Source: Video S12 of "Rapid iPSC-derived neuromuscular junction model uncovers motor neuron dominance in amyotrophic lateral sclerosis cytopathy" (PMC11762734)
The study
The authors make human neuromuscular junction (NMJ) cultures by thawing iPSC-derived skeletal myoblasts, maturing them into a muscle layer for 5 days, then seeding thawed iPSC-derived motor neuron spheres on top. They compare motor neurons carrying ALS-linked SOD1 mutations with isogenic healthy ones.

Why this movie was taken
It is a functional test of the healthy control coculture, SOD1 D90D motor neurons on SOD1 D90D skeletal muscle, probably 12 days after myoblast thawing. It is bright-field, with no fluorescent marker. Printed labels read "Before CaCl2" and "After CaCl2"; the fields shown under the two labels may not be the same. By the methods, cultures were filmed for about 30 s, CaCl2 was added to 25 mM final, and they were filmed for another 30-60 s. Playback speed and scale are not given. The genotype is not printed in the frames; it comes from the video number and the text.

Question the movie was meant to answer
Does the culture move before and after CaCl2 and, if so, where and in what pattern?

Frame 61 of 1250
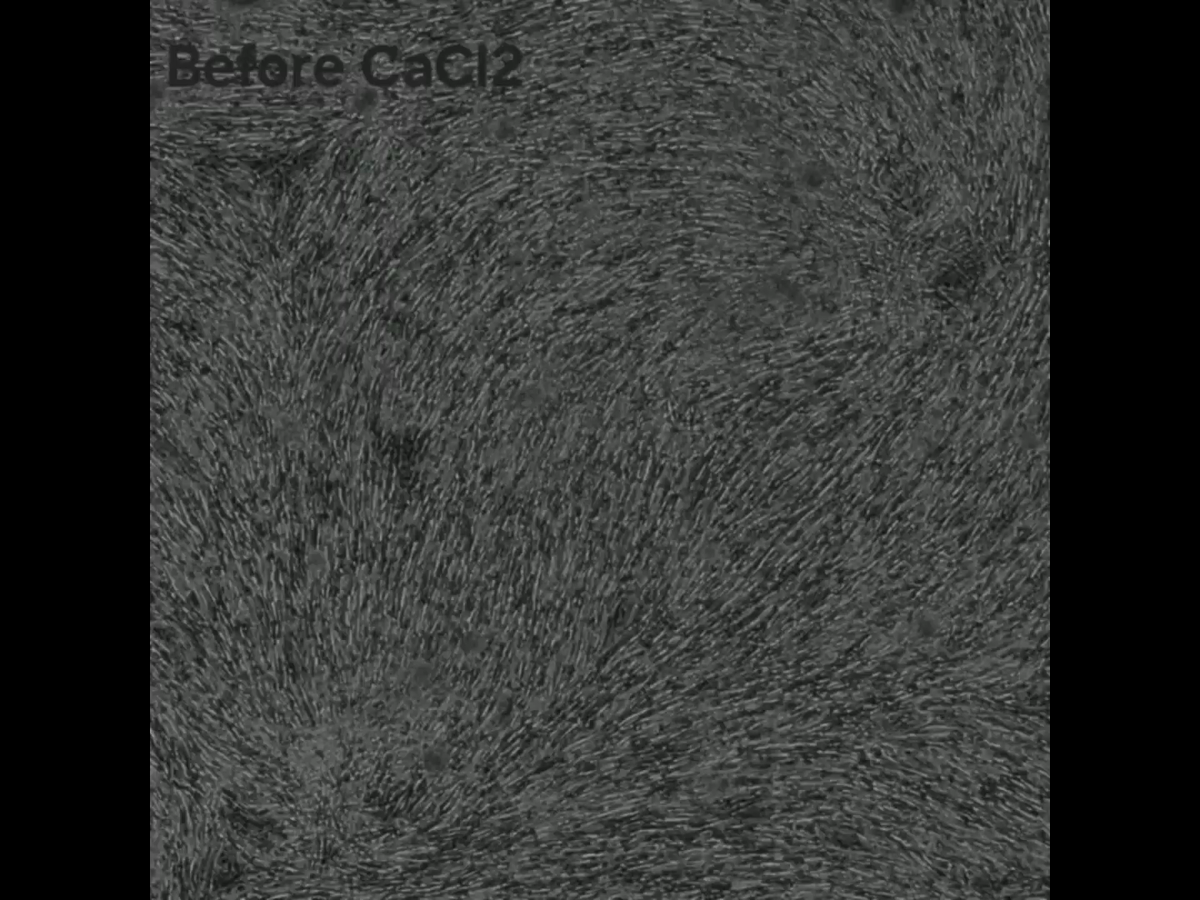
This coculture is a dense sheet of human skeletal muscle cells with motor neurons seeded on top. In a working NMJ, an action potential opens calcium channels in the motor terminal, and the calcium that enters triggers acetylcholine release. Acetylcholine receptors then depolarise the muscle fibre, which releases calcium from its sarcoplasmic reticulum and shortens. Raising external CaCl2 should steepen the drive for calcium into terminals and promote transmitter release. It could also act directly on muscle, or dampen excitability by screening membrane charge, so movement alone would not prove synaptic transmission.

Before CaCl2, the muscle layer is confluent and intact. Elongated cells, probably myotubes with unfused myoblasts among them, pack side by side in curving domains, and their alignment breaks down where domains meet, as in the disordered patch of the close-up. Such local order is common in crowded spindle-shaped cells, and it means any shortening would pull along a different axis in each region. The few dark patches could be motor neuron clusters, cell clumps or out-of-focus debris; axons and synapses cannot be identified without markers. One still frame cannot show whether the muscle is quiet or already twitching, so this serves as the structural baseline.

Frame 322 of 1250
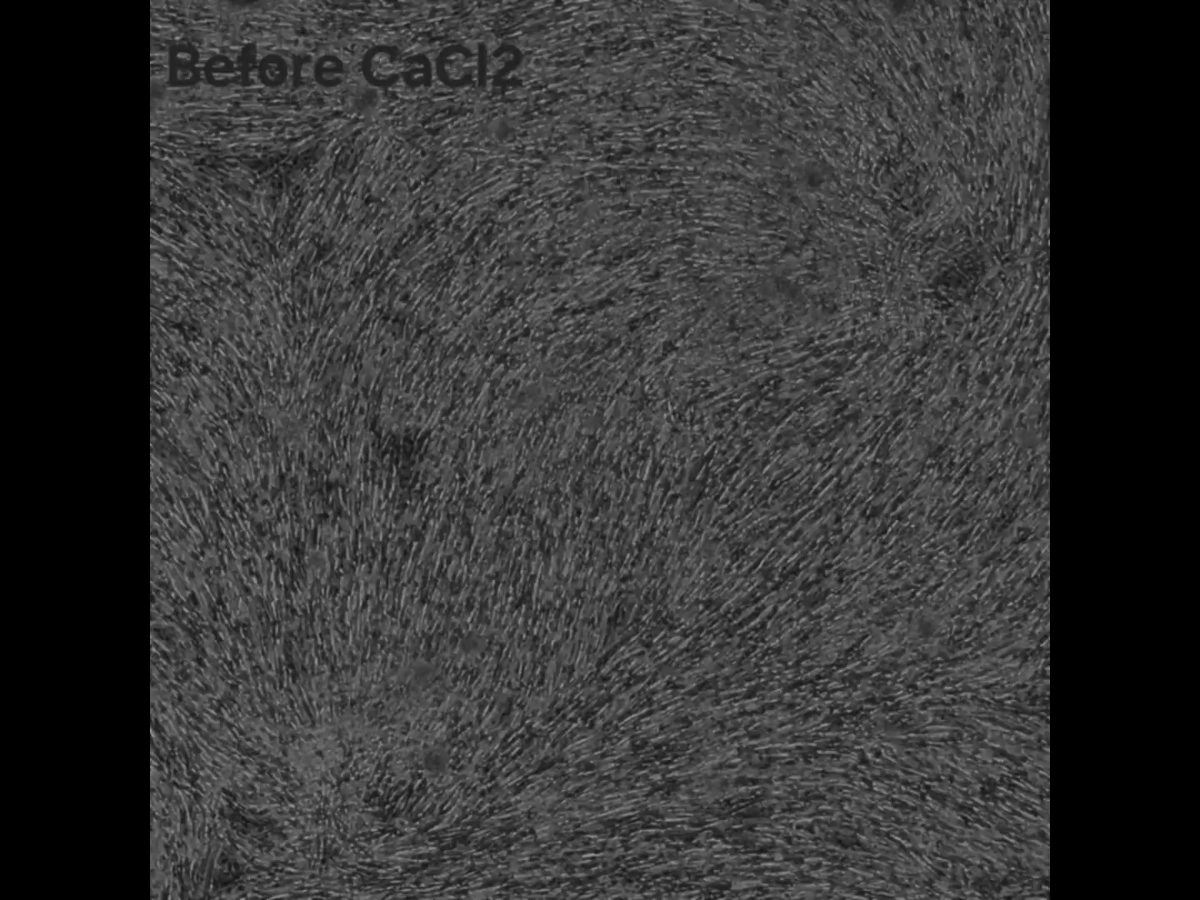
The muscle layer shows no movement before CaCl2. The same cells, domain boundaries and dark patches keep their positions to within a small fraction of a cell width from frame 61 to 322, with no region shortening along its own axis and no neighbouring cells being dragged. The only clear difference is a uniform change in image tone, which is not a tissue response.

This argues against a sustained contracture, a slow pull across the sheet or repeated large twitches. The picture hardly changes at all between frames, however, so heavy compression or a held still image could hide very small or brief twitches. Several states would look this quiet: motor neurons that are not firing, terminals releasing too little acetylcholine to bring the muscle to threshold, or myotubes whose excitation-contraction coupling is still immature. At mature junctions, single spontaneous vesicles depolarise muscle only slightly, so some release could continue without movement. Bright-field cannot separate these possibilities, but the stillness gives a low baseline for judging movement after CaCl2.

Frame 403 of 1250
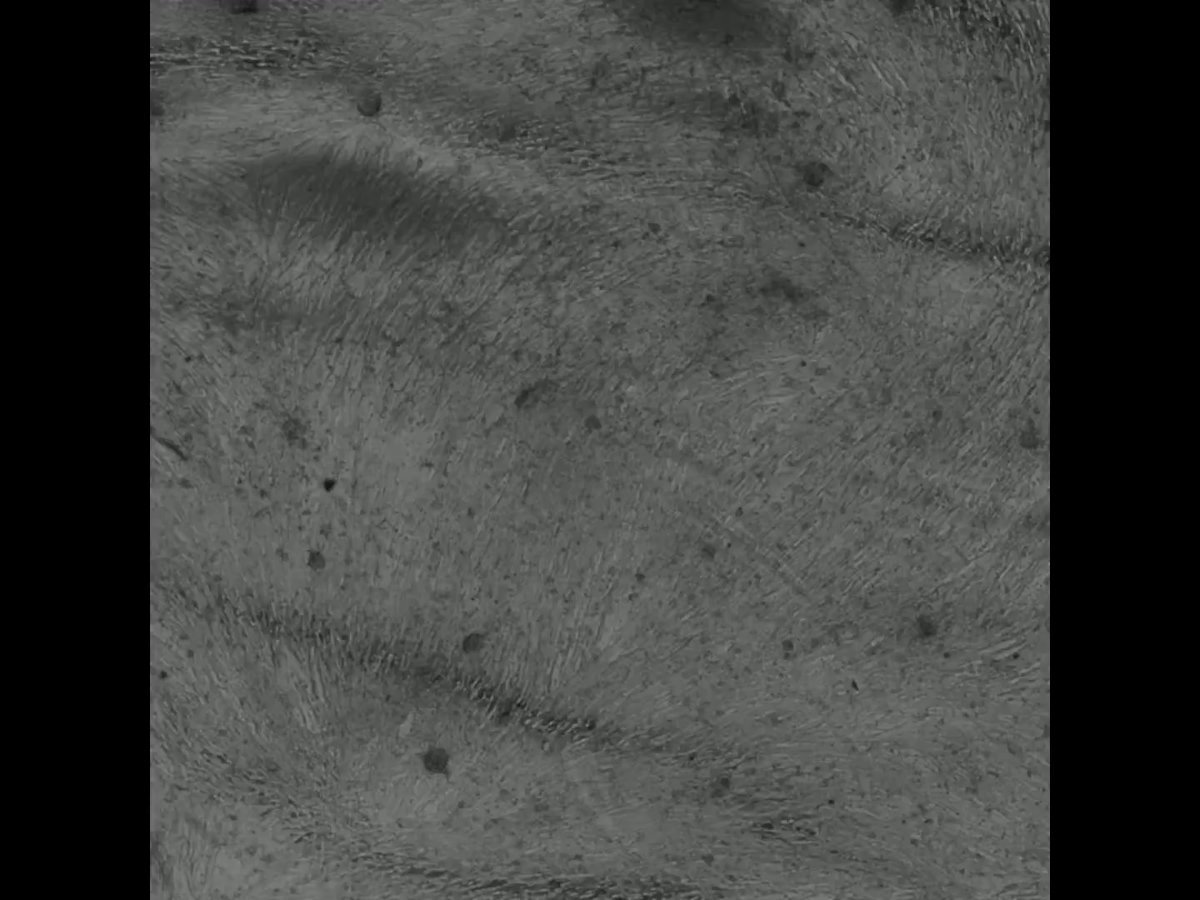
The muscle layer keeps its architecture while something above it breaks up the view. At about frame 391, slanted bands wash out the cells over the lower right of the sheet. By frame 397 they have passed and the cells lie where they lay before, to within a fraction of a cell width, so this is the same field and the dish has not shifted. At frame 403 broad, shadowed bands return over nearly the whole sheet, several crossing the long axes of the cells. The first label has gone and no second label is visible yet.

A ripple on the surface of the medium would redirect the light and could come and go this quickly, so disturbed liquid, perhaps from adding CaCl2, is the likelier cause. Shortening myotubes could in principle buckle weaker neighbours into folds across the cells, but that should have left some cells displaced after the first bands passed. Refocusing or calcium salt precipitate could also blur outlines.

Several round dark spots hold position through this, so they are not carried in the moving liquid. Whether they are motor neuron clusters, debris on the culture or marks on the optics cannot be told here.

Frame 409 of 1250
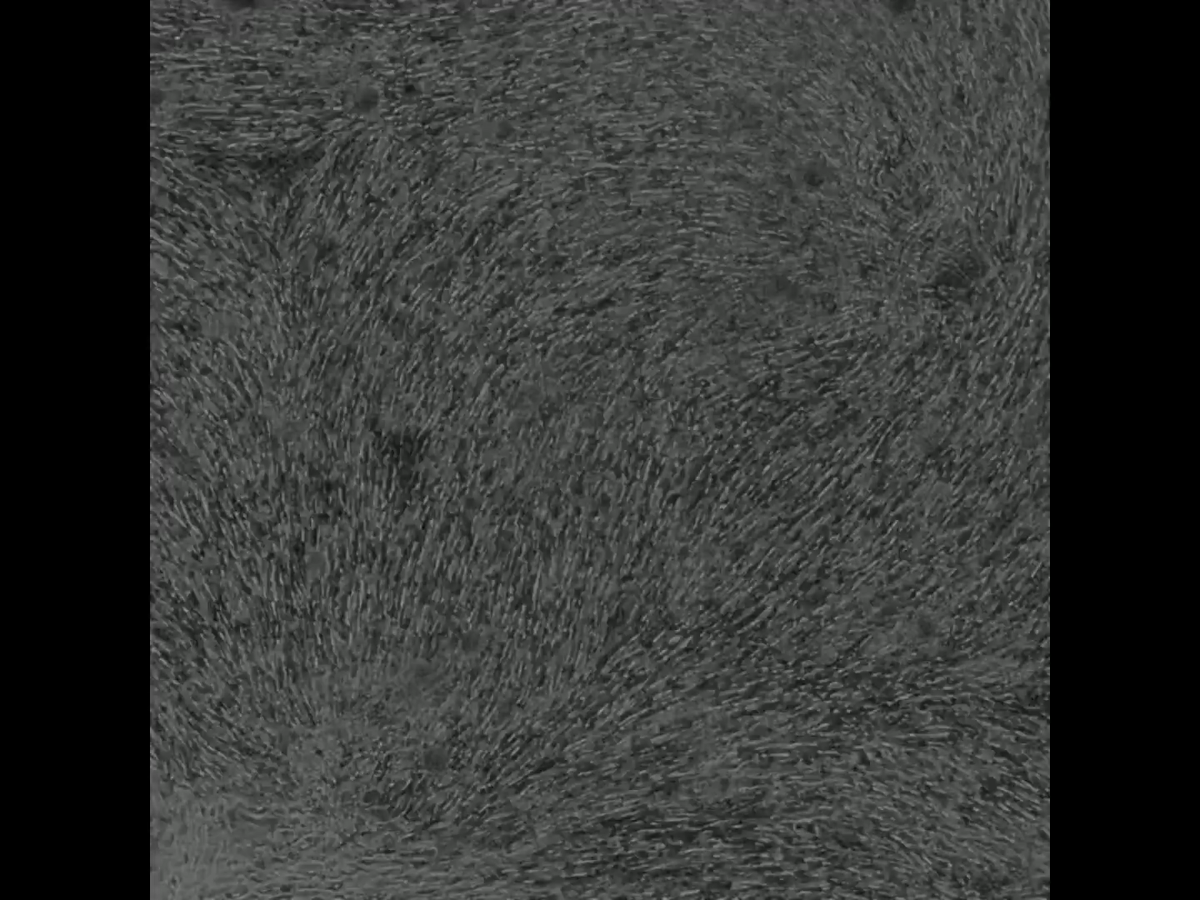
The muscle sheet reappears flat and unmoved within about six frames. The broad bands have gone, and elongated cells form continuous, curving domains with crisp outlines, including where the darkest band had been. The cells lie where they lay at frame 400, to within a fraction of a cell width.

A sheet that had been compressed and then pulled flat by its own elasticity would be unlikely to return every cell so exactly. A passing optical disturbance, most likely moving medium, therefore explains the bands better than a contraction that relaxed as calcium was pumped back into the sarcoplasmic reticulum. It also argues against a lasting precipitate or a permanent fold.

Several sharp spots fade as cell contrast returns, while the large dark patches that belong to the cell texture come back. Which spots show therefore depends on the lighting, and their coming and going does not mean that they moved. A very small twitch under the bands could have been missed, and nothing here reports transmitter release.

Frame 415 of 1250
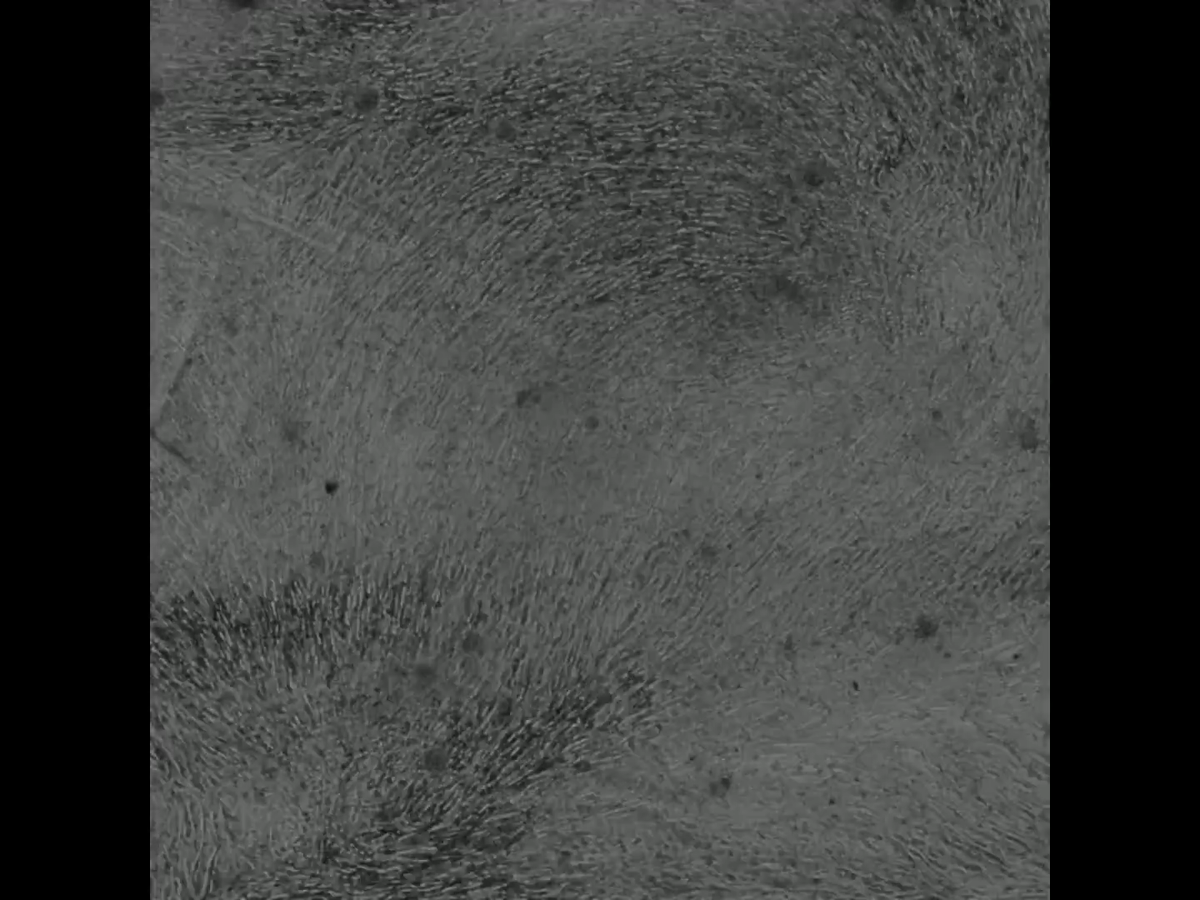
The muscle sheet shows no shortening as a second disturbance sweeps over it. It holds still at first, then within about three frames its cells lose contrast over much of the field, staying crisp in an upper arc and a lower-left wedge. The swirl where domains meet near the upper right keeps its place, so this is the same field without sideways drag.

Synchronous myotube contraction could lift a sheet held at scattered attachments, and in other muscle cultures a twitch can rise this fast. But shortening should also pull neighbouring cells along their axes, which I cannot see. Sharp specks and straight lines, possibly scratches on the dish, become visible at the same moment, as expected if the light is redirected and the cells lose their own contrast. Liquid moving above the culture is the likeliest cause, with refocusing possible.

The pattern differs from the bands at frame 403, which again suits a changing liquid surface rather than folds fixed in the tissue. A rhythmic return with cell displacement would favour contraction.

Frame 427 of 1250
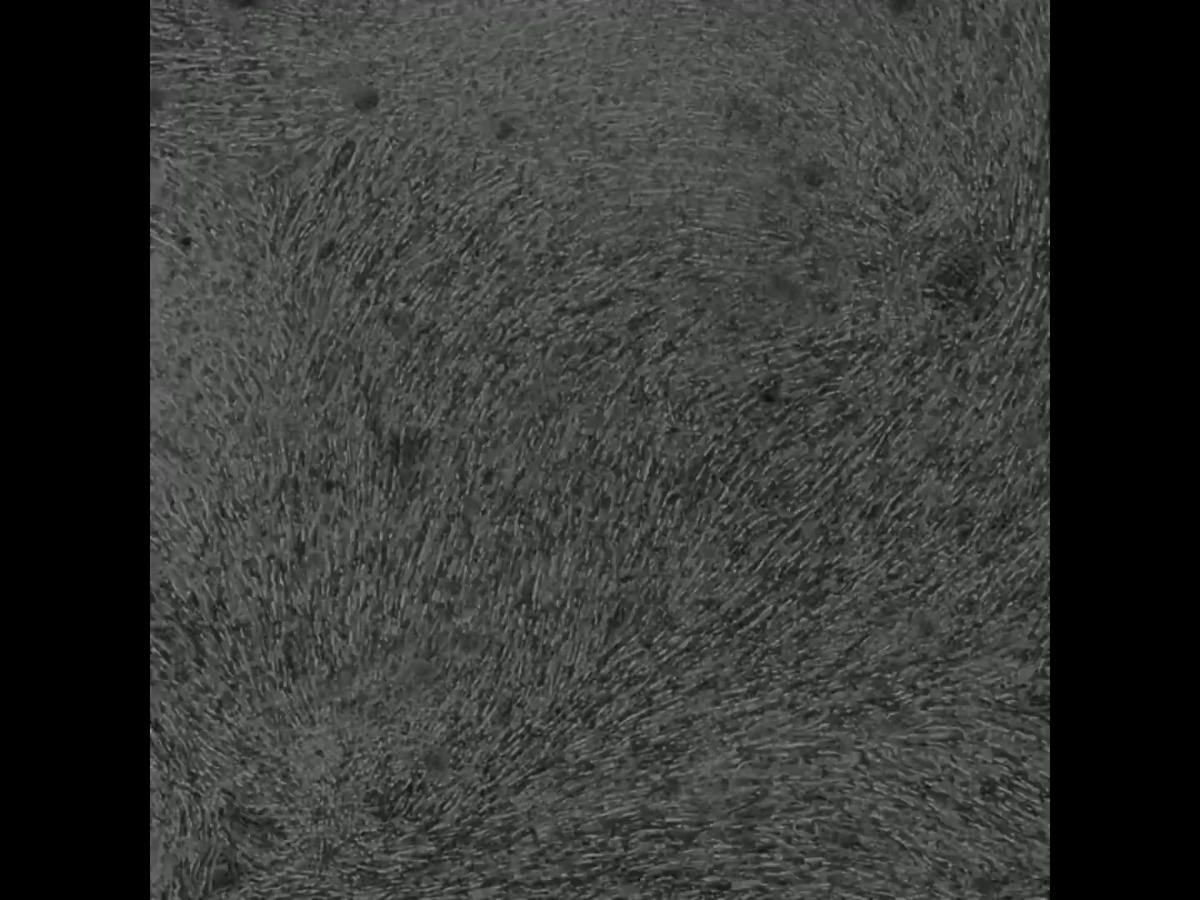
The muscle layer most likely keeps its shape while the liquid above it moves, probably disturbed by adding CaCl2. The bands return, but each time along a different path. Within a dozen frames the cells sharpen, a broad stripe crosses them, a second band takes another slant, and then most of the sheet is crisp again.

Contracting myotubes should shorten repeatedly along the same axes and drag their neighbours. Here the domain boundaries and recognisable cells reappear in place, with no lasting displacement. Ripples at the medium surface would refract the light and mask cells in just this way, and a dark speck drifting near the left edge fits moving fluid. Small twitches could still be hidden under the passing bands.

The dark patch by the upper-right domain boundary returns whenever contrast does, so it probably belongs to the culture, perhaps a motor neuron cluster. A fair test of calcium-driven contraction needs the liquid to settle.

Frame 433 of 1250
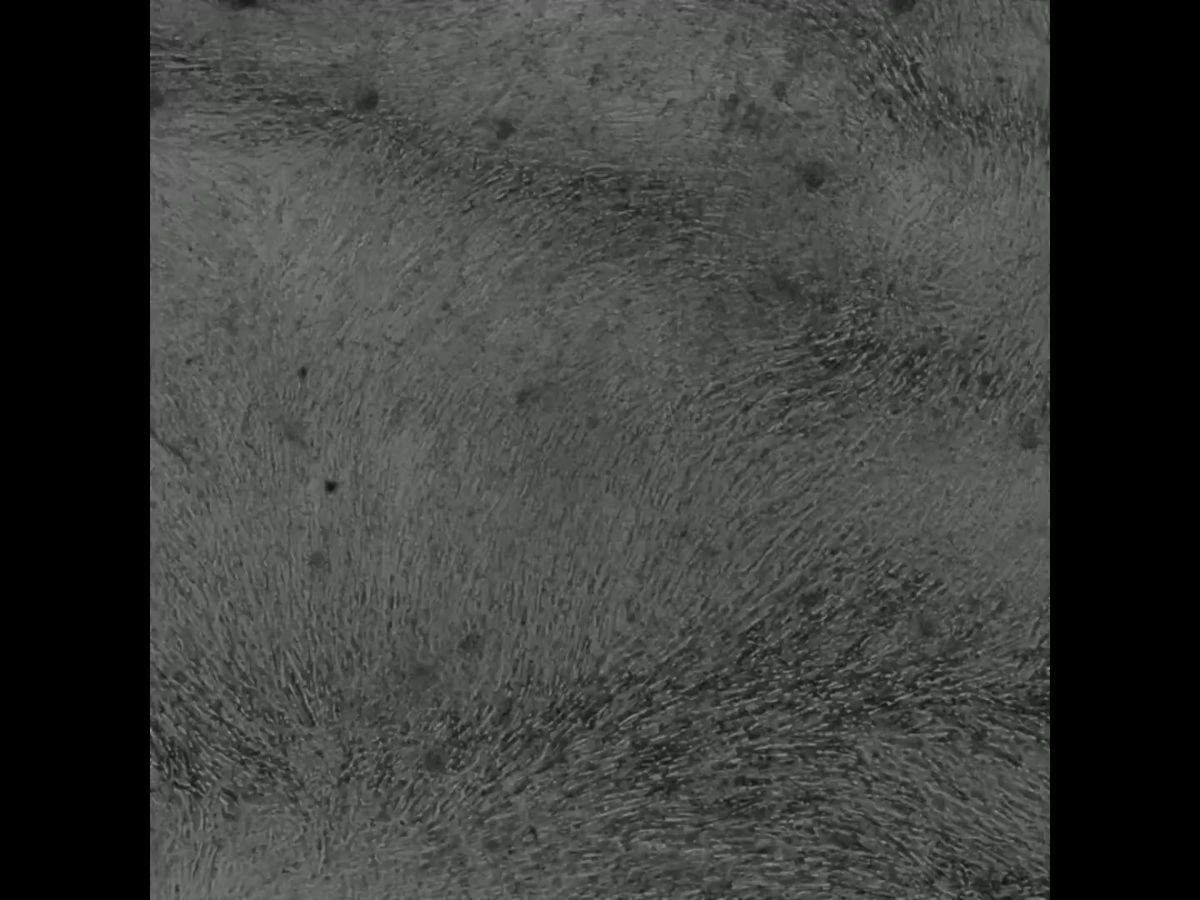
The muscle sheet still shows no contraction of its own, while the liquid above it probably keeps sloshing. The cells lose contrast over most of the sheet, then reappear in a new broad arc. In the lower-right domain they fade almost completely and return within about three frames with the same curvature and spacing, and neighbouring cells are not visibly dragged.

The band also crosses several alignment domains without following their axes. A contraction wave would be an unlikely source: skeletal myotubes largely lose their electrical coupling as they mature, and each domain should pull along its own axis. Transparent cells fade while opaque specks stay dark, as expected if a tilting liquid surface redirects the light.

The dark patch at the upper-right boundary stays hidden although cells just below it are sharp, so my suggestion of a motor neuron cluster is weaker. Small twitches, and any calcium effect, remain untested.

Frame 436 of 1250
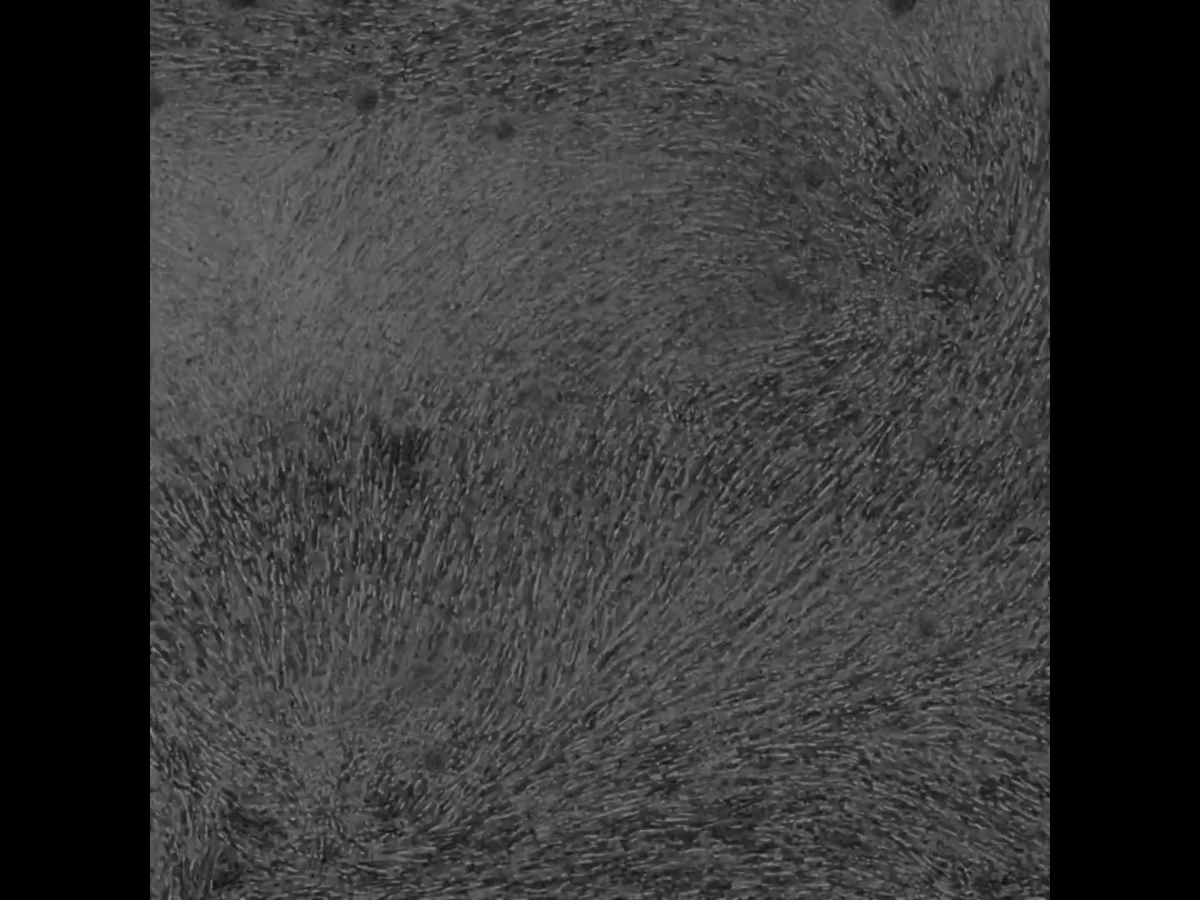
The muscle sheet gives no sign of shortening as the optical disturbance moves off most of it. In the lower-left domain, faded cells regain strong contrast within about three frames and still fan out from the same convergence point, with matching curvature and no obvious drag on their neighbours. Had the myotubes contracted and relaxed, some cells should have shifted along their axes. Unchanged architecture fits a medium surface settling or tilting anew above a passive sheet. The upper-left cells are still washed out, so the liquid is probably not yet calm.

A sharp dark speck in the left half vanishes as the cells return, while several softer spots stay put. My earlier use of persistent specks as evidence for refraction was therefore too simple, since some may drift in the medium or show only under certain lighting. The upper-right dark patch reappears with the cells, which again suits a structure in the culture, though not specifically motor neurons. Any calcium response remains untested.

